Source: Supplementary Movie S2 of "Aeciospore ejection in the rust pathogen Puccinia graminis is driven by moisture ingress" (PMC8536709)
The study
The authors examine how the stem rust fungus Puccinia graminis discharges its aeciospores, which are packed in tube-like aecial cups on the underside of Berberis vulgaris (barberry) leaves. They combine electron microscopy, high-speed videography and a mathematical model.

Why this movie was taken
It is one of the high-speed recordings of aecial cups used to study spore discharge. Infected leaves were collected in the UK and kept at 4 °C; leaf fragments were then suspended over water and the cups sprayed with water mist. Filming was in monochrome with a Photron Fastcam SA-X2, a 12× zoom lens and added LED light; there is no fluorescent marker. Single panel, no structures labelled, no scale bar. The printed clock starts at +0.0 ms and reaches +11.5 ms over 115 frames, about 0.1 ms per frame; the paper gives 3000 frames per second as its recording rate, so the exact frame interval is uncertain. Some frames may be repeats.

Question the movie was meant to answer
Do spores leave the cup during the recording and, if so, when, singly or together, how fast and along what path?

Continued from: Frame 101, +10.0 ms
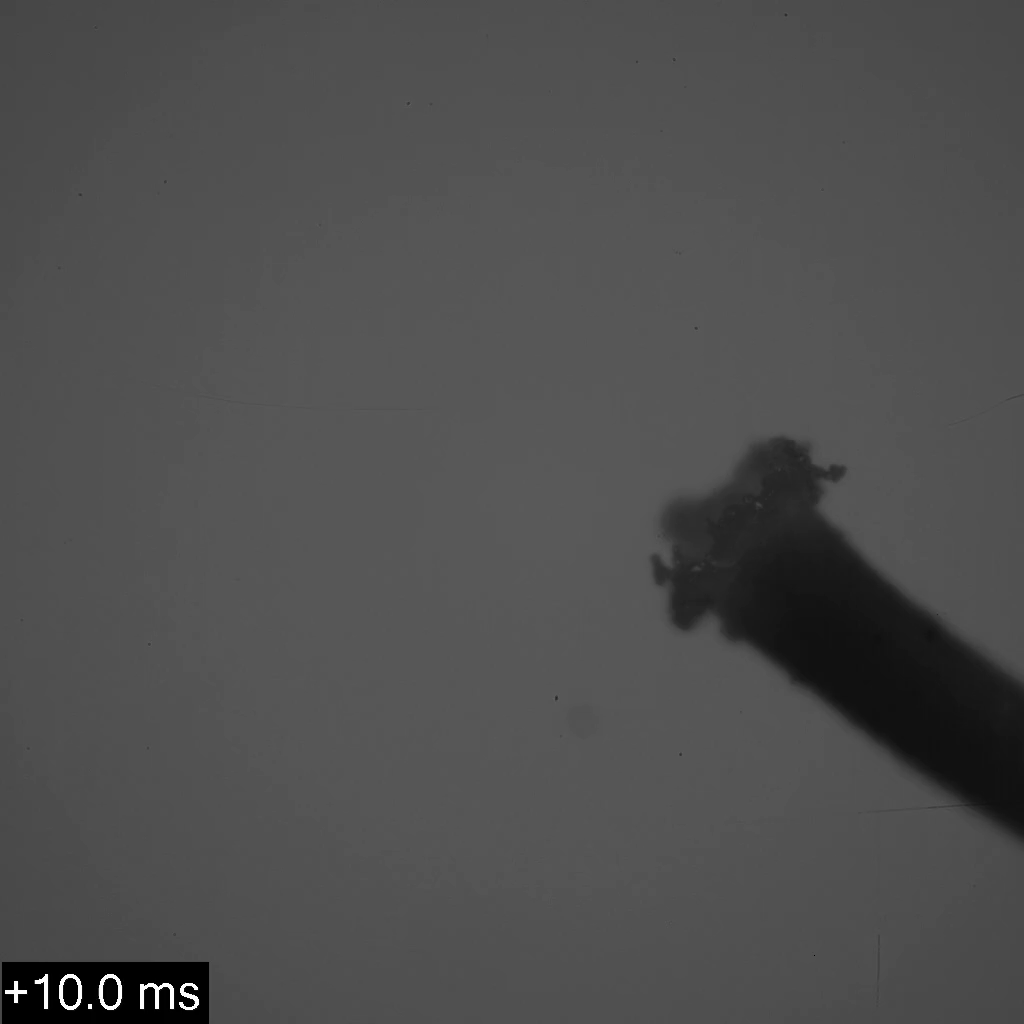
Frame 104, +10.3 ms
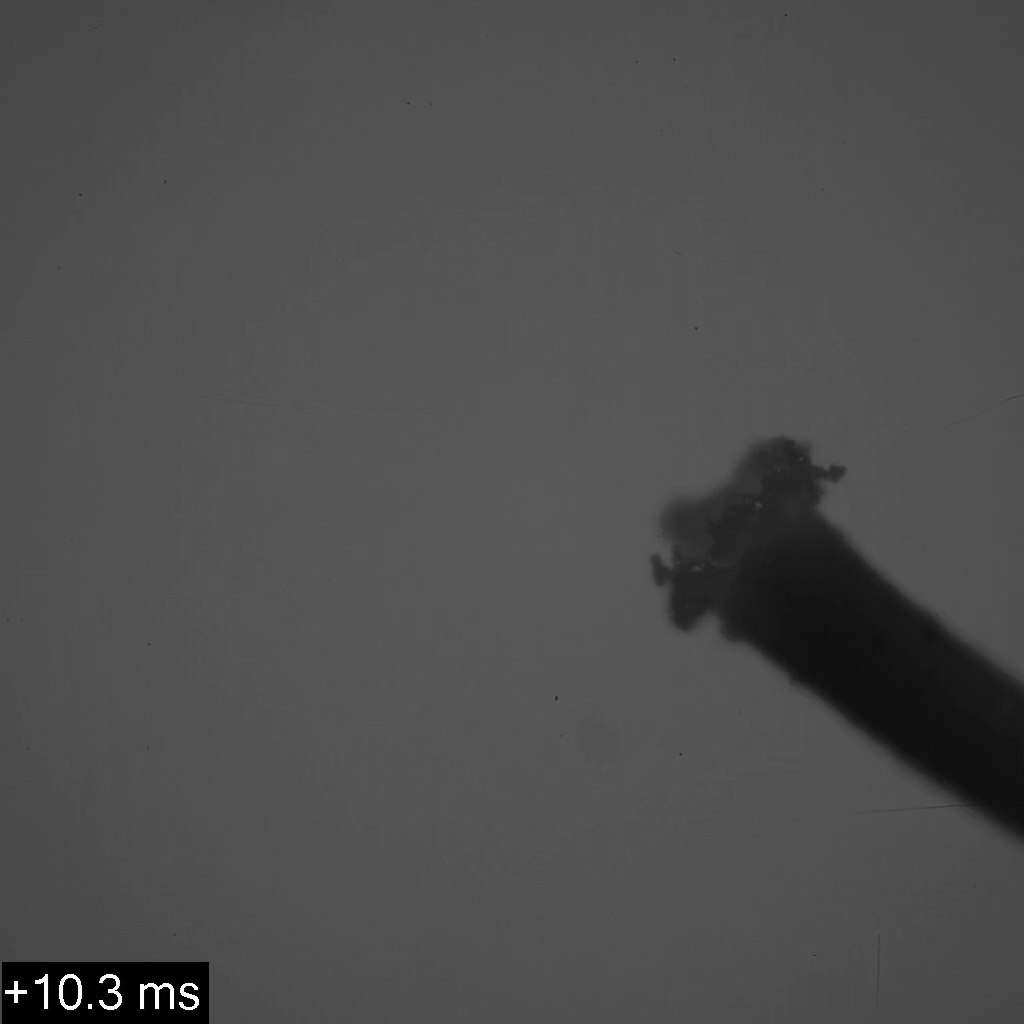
The airborne spore or small clump is still carried at a nearly steady velocity below the mouth by smoothly moving air. It sinks a little under two of its in-focus widths and drifts just over one toward the cup side, matching its recent rate within error, and nothing visibly pulls it toward the peridium.

Its disc is now so pale and spread by defocus that it can no longer show whether one spore or several left together.

The torn peridial rim and its clinging lumps keep their shape, and no second body emerges. Either the remaining spores have not built enough strain to launch, or this cup is nearly spent; the opaque wall hides which.

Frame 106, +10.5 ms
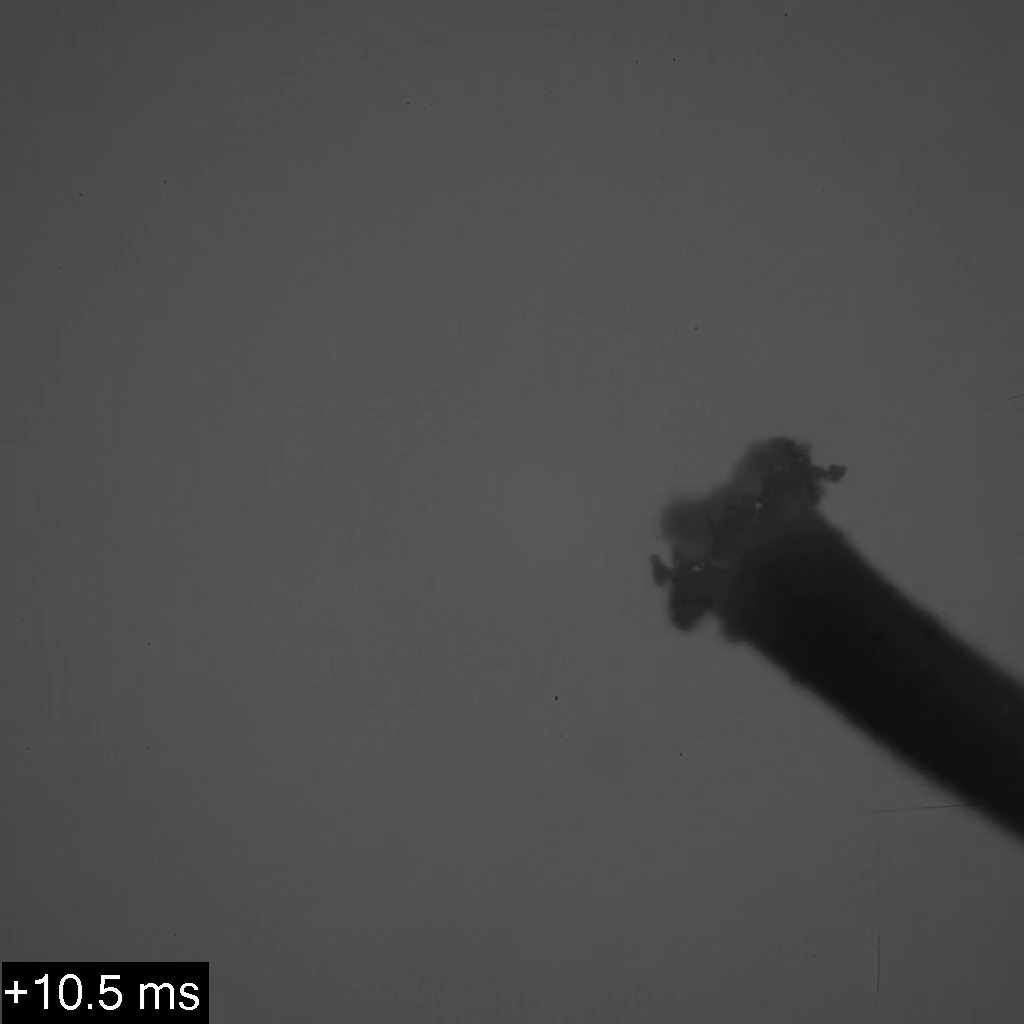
The airborne spore or small clump is probably still sinking and drifting toward the cup side with the surrounding air, but it is now almost too faint to follow. Its broad, pale disc shifts slightly along the earlier path by +10.4 ms and barely stands out from the background by +10.5 ms, so its velocity can no longer be measured reliably. The body has not landed on or been pulled onto the peridium, because the last traces of the disc lie in open air below the mouth. A spore wall could not dissolve this quickly, so defocus remains the likely cause of the fading, and video compression may have erased the last faint contrast.

The torn peridial rim, its clinging lumps and the tube wall stay still, and no second body emerges. The first launch therefore still has no visible follow-up, although turgor could be building unseen in the spores that remain.

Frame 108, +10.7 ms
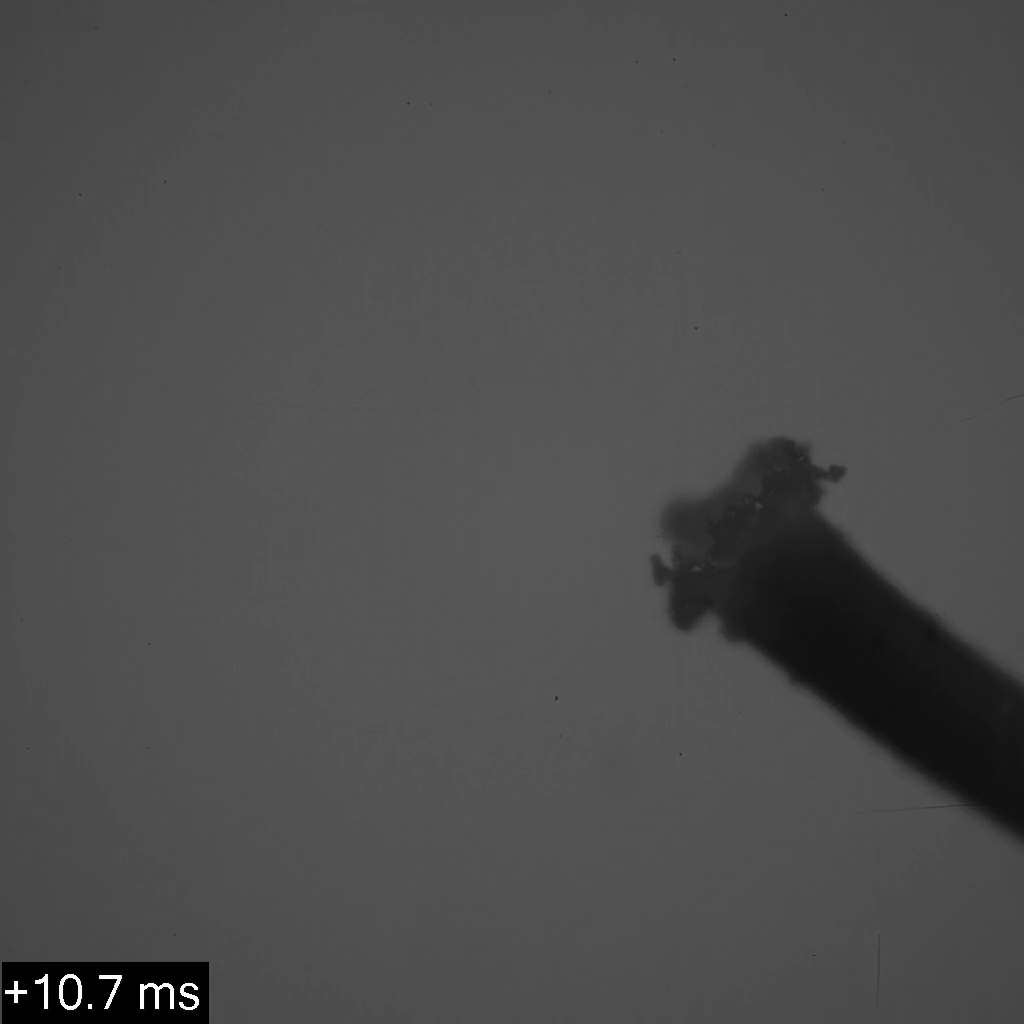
The airborne spore or small clump is probably still riding the local air below the mouth. A very pale, broad disc is again just discernible at +10.7 ms, a little lower and nearer the cup side than its last trace. The shift is roughly one in-focus body width, about what the earlier steady sinking and drift would give in 0.2 ms, though the edge is too soft for a real speed. Its return on the expected course supports the view that the body did not vanish by evaporating. The near-loss at +10.5 ms was more likely compression hiding a defocused spore.

The cup shows no change: the torn peridial rim, its clinging lumps and the tube wall stay still, and no second body emerges. This short pause says little about the spores inside, since turgor would build far more slowly than this.

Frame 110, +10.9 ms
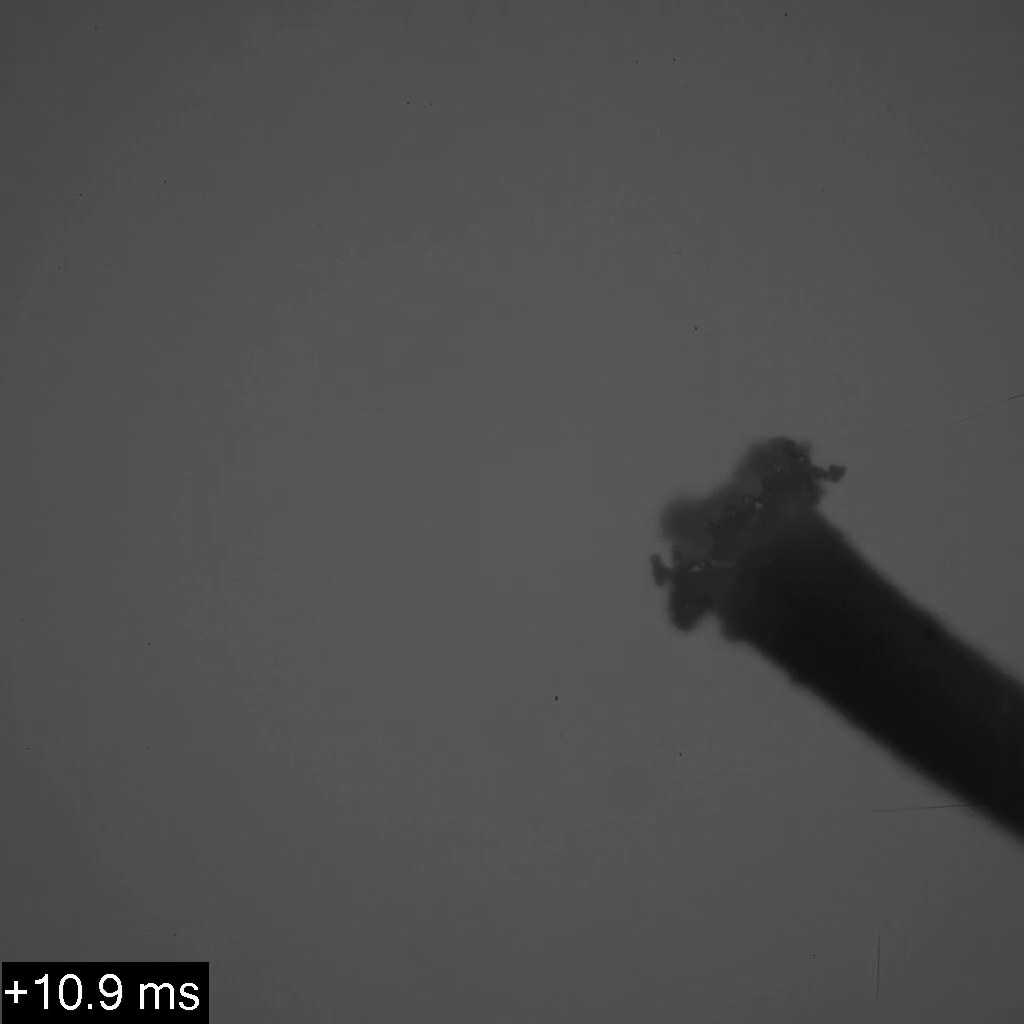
The airborne spore or small clump is still sinking and drifting toward the cup side with the local air. Its pale disc is barely traceable at +10.8 ms but discernible again at +10.9 ms, lower and nearer the tube by somewhat under one in-focus body width in each direction. Within the large error of so soft an edge, that fits its earlier steady velocity, so weight and drag are probably still balanced and the peridium is not visibly drawing it in. A body that reappears on its expected course cannot have evaporated in between, so the loss at +10.8 ms is best read as compression hiding a defocused object.

The torn peridial rim, its clinging lumps and the tube wall stay still, and no second body emerges. The movie therefore still shows a single local release, with the state of the remaining spores hidden inside the cup.

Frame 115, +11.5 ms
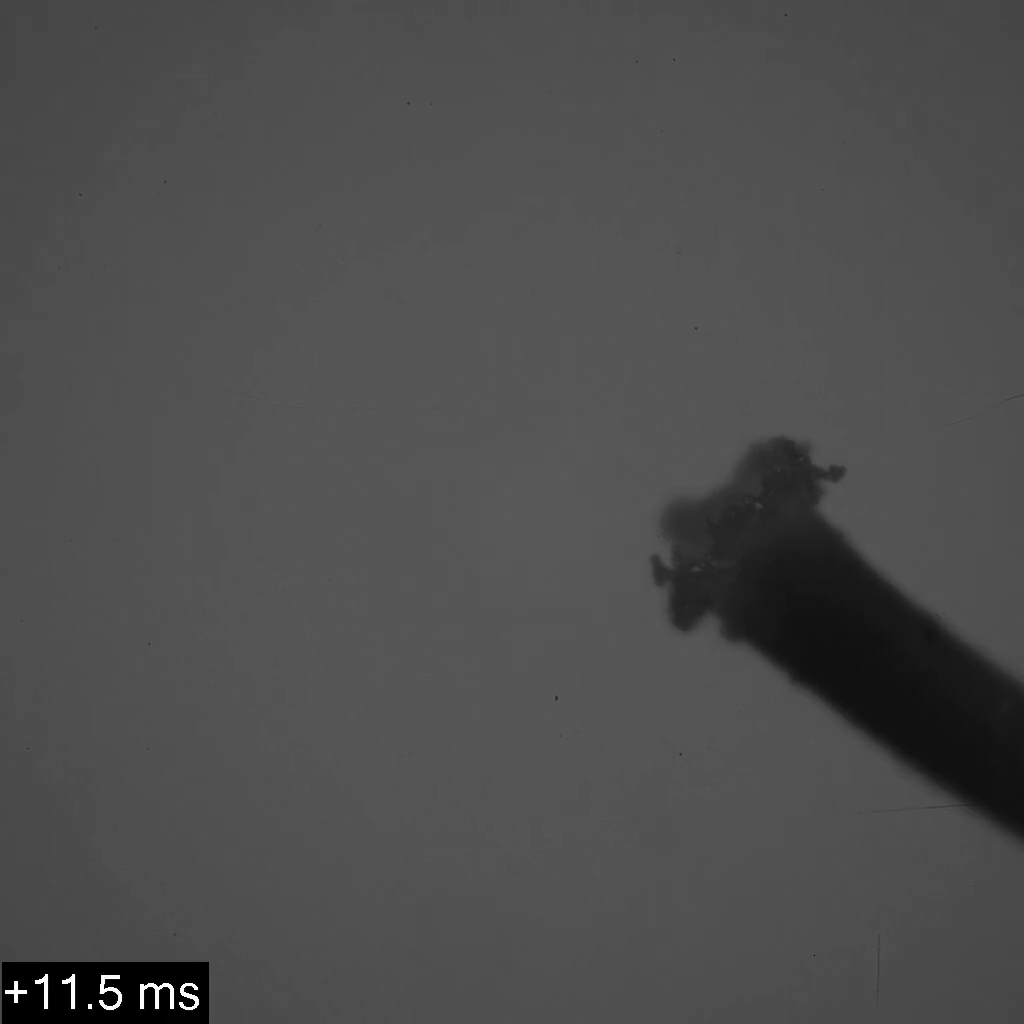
The airborne spore or small clump is still drifting in open air below the mouth when the recording ends. Its pale disc is hard to see by eye after about +11.1 ms, but a very faint darkening stays on its expected course, lower and nearer the tube, through +11.5 ms. Continued defocus explains the fading; landing on the peridium is not seen.

The cup ends the recording with its torn rim and clinging lumps in the same shape and no second body emerging, although the whole tube lies about a third of a body width lower than at the start. This movie therefore shows one projectile leaving near +0.4 ms, outward along the tube's axis, at roughly 0.6–0.7 m/s by the printed clock or a third of that at 3000 frames per second, assuming an 18 µm body. Drag soon stopped it, and moving air, with a smaller share from gravity if the printed clock is right, then carried it down and back. Sudden rounding of turgid spores probably supplied the push, but the opaque cup hides that step, and whether one spore or several left stays unresolved.

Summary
The aecial cup is a rust fruiting tube: the peridium surrounds packed aeciospores and had already torn open at its tip. Work on other rusts suggests that water swells the packed spores until their flattened faces suddenly round up, but the opaque wall hides this step. In the study's movie of an isolated spore, added water does make it about a quarter wider and rounder.

One projectile, probably a single spore or small clump, leaves the mouth near +0.4 ms, roughly along the tube's axis. Drag slows it, and its outward travel ends near +3.0 ms, roughly 30 body widths beyond the rim (about 0.5–0.6 mm if it is 18 µm wide). It stops rising near +2.4 ms, then turns down and back toward the cup side. Its velocity settles smoothly, with a decay time of about 1.1 ms, toward that of air moving the same way. From +5.0 to +10.0 ms its path is almost straight while it speeds up by about a fifth. It defocuses below the mouth, is hard to see after about +11.1 ms, and leaves only a faint trace on course at +11.5 ms.

The cup keeps its shape throughout. The whole tube shifts slightly, ending about a third of a body width lower than it began.

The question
The movie answers the question partly. Something spore-sized does leave, as one isolated projectile: the rim shows no clear streak at +0.3 ms, one appears at +0.4 ms, and the body is well clear by +1.5 ms. No second launch appears by +11.5 ms. The path runs outward along the axis, then turns down and back toward the cup side (+3.3, +5.3 and +10.0 ms).

Early speed is about 0.6–0.7 m/s by the printed clock, or about 0.2 m/s at 3000 frames per second, assuming an 18 µm body. Exit speed could be higher. The printed clock is probably right: the study's other discharge movie prints steps of a third of a millisecond, as 3000 frames per second requires, while this one steps by 0.1 ms. Whether one spore or several stuck together left, and what pushed them, stays unresolved.

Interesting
1. The projectile brakes like one spore. A decay time of 1.1 ms suits a water-dense sphere about 19 µm wide, and two bodies tracked in the other discharge movie take about 1.1 and 1.7 ms. At 3000 frames per second it would be nearly 4 ms, a body about 35 µm wide, so a clump. The tube is about ten body widths across; if cups are 0.2–0.3 mm wide, the body is about 20–30 µm. Confidence is moderate; a pair of smaller spores would brake much the same. A scale bar and projectiles caught on a slide would test it.

2. Air takes over within about half a millimetre of the mouth. On the printed clock the body descends at about 0.1 m/s, roughly ten times a single spore's expected settling speed, so the current does most of the carrying. Discharge may serve mainly to free spores from the cup, with wind doing the dispersal. I am fairly sure for this event only. Tracer particles in still and moving air would test it.

3. The cup moves too. Its edges rise by less than a tenth of a body width by about +3 ms, then the whole tube sinks by about 0.4 width by the end while background specks stay fixed. It could be swaying in the same air current or sagging under water; a delayed reaction to launch is unlikely. The downward shift is clear; its cause is a guess. Longer recordings of misted and dry cups with airflow controlled would separate these.

